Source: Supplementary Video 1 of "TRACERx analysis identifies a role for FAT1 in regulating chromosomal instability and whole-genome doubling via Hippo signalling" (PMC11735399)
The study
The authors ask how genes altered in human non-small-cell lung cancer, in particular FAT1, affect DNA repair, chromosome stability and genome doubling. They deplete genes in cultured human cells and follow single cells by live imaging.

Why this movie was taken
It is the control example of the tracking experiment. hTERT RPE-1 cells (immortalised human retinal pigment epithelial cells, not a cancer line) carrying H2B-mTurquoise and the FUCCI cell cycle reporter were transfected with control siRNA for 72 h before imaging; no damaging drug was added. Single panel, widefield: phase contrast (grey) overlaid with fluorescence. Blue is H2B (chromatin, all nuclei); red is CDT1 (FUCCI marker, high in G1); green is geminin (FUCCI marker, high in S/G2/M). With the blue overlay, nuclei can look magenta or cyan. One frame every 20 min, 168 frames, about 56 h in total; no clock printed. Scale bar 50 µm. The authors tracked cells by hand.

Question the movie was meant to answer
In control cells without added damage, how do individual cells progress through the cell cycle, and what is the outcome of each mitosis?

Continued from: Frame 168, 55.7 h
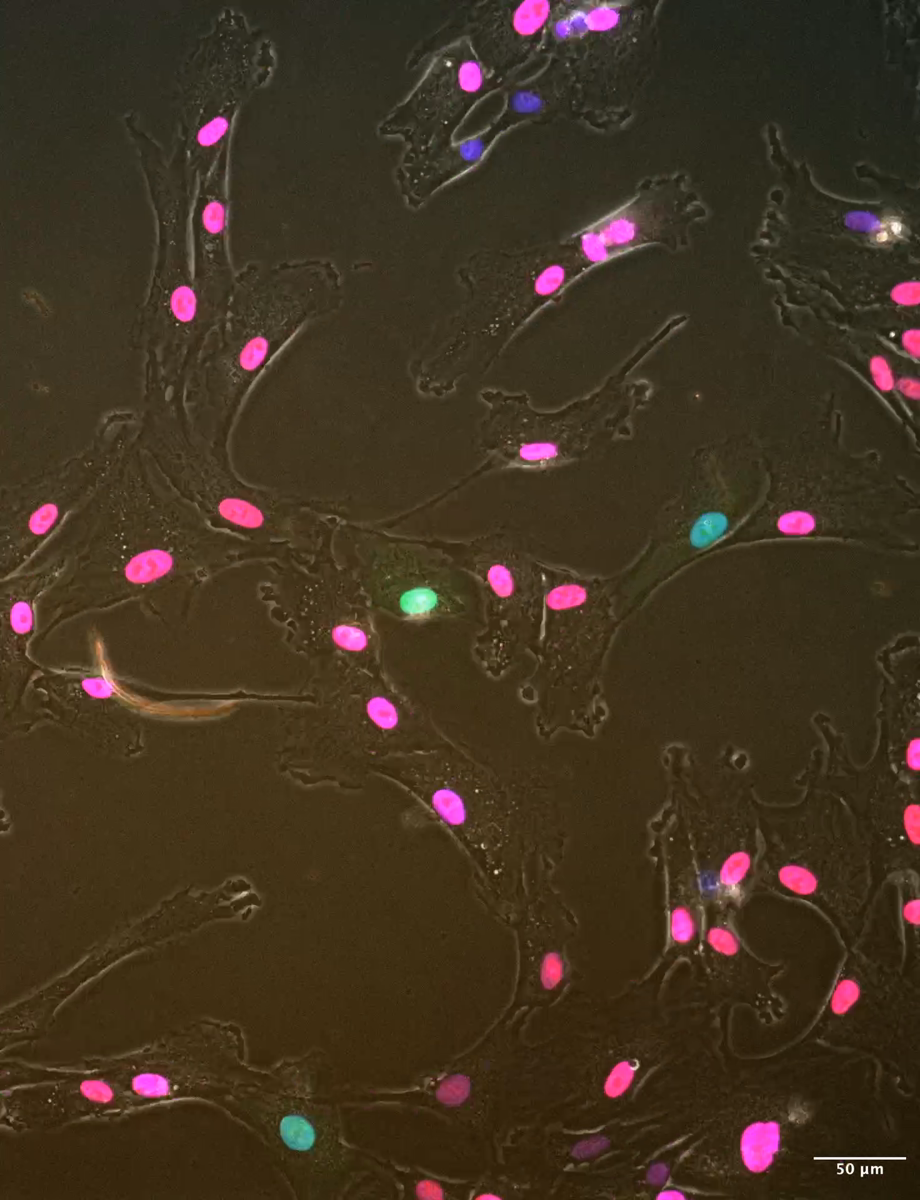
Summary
RPE-1 cells cycle by alternating two destruction programmes. In G1, APC/C-Cdh1 removes geminin while CDT1 accumulates. At S-phase entry CDT1 usually falls within about 20-60 minutes and geminin builds over hours, as at 5.3–9.0 h and 43.3–47.0 h; in one cell geminin rose for about two hours before CDT1 fell. From CDT1 loss to division most followed cells took about 8–12 h, one about 17 h. One cell born at 26.3 h divided by 41.7 h, and another probably ran from 37.3 to 55.0 h, cycles of about 15 and 18 h. At mitosis geminin fills the rounded cell, then disappears around chromatin separation, consistent with APC/C activation. Daughters regain CDT1 over several hours, some more slowly.

Cells committed individually: probable sisters born at 17.7 h lost CDT1 near 23 and 25.7 h. The population was mixed at 0 h and mostly CDT1-positive from about 32 h, with no geminin-positive nuclei in view at 42.0 h. S-phase entry resumed by 43.7 h. Migration, contraction and changing contacts continued throughout, usually without a cell cycle change.

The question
The movie answers this partly. I followed about twenty-one divisions; all rounded briefly and left two daughters, shown clearly at 4.0, 23.0, 31.0, 37.3, 47.0 and 53.0–55.0 h. Where entry was visible, geminin spread to chromatin separation took about an hour or less, and I saw no death in mitosis or prolonged arrest. Five other cells lost geminin with one undivided nucleus: two flat cells by 5.3 h, a contracted cell by 5.0 h, and flat cells by 25.3 and 30.3 h. Four lost it over hours without rounding, so they left G2 without mitosis; the contracted one could have failed mitosis. They gained CDT1, and none was seen to re-enter S phase, one being followed to 55.7 h. At this resolution and 20 min spacing, small segregation errors and ploidy cannot be judged, and one field gives no reliable frequency.

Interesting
1. Four or five cells left the cycle from G2 undivided in a control without added damage, at least two after 16 h or more in S/G2. In RPE-1 cells damaged in G2, p53-p21 signalling causes slow geminin loss and a lasting tetraploid G1-like arrest (PMC12316910). Spontaneous damage, transfection or light stress could do the same here. I am confident of the skips, not of their cause. Test with a p21 reporter, 53BP1 imaging, DNA content, lower light and p53 depletion.

2. The cells shifted toward G1 and S-phase entry paused around 42.0 h. Exhausted growth signals, light stress or crowding could lengthen G1, and the undivided G1-like cells add to it. I am moderately confident of the shift in this field, but migration changes the sample. Test by refreshing medium, reducing light, varying density and imaging CDK2 activity.

3. A cell with a lobed or budded nucleus entered S phase after 17.0 h and divided by 27.0 h, while a lobed CDT1-positive nucleus of about 2.4 times the usual area was seen at 31–35 h and, probably the same one, from 45.3 h to the end. Nuclear defects may not always arrest these cells, and the second may be polyploid. A third unit carried two CDT1-positive nuclei from 0 h to the end, one within a rounded body, probably a cell inside another. I am confident of the first cell's division, less so of its defect's origin, of polyploidy or of internalisation. Test with confocal imaging, membrane and lamin staining, centromere FISH and DNA quantification.

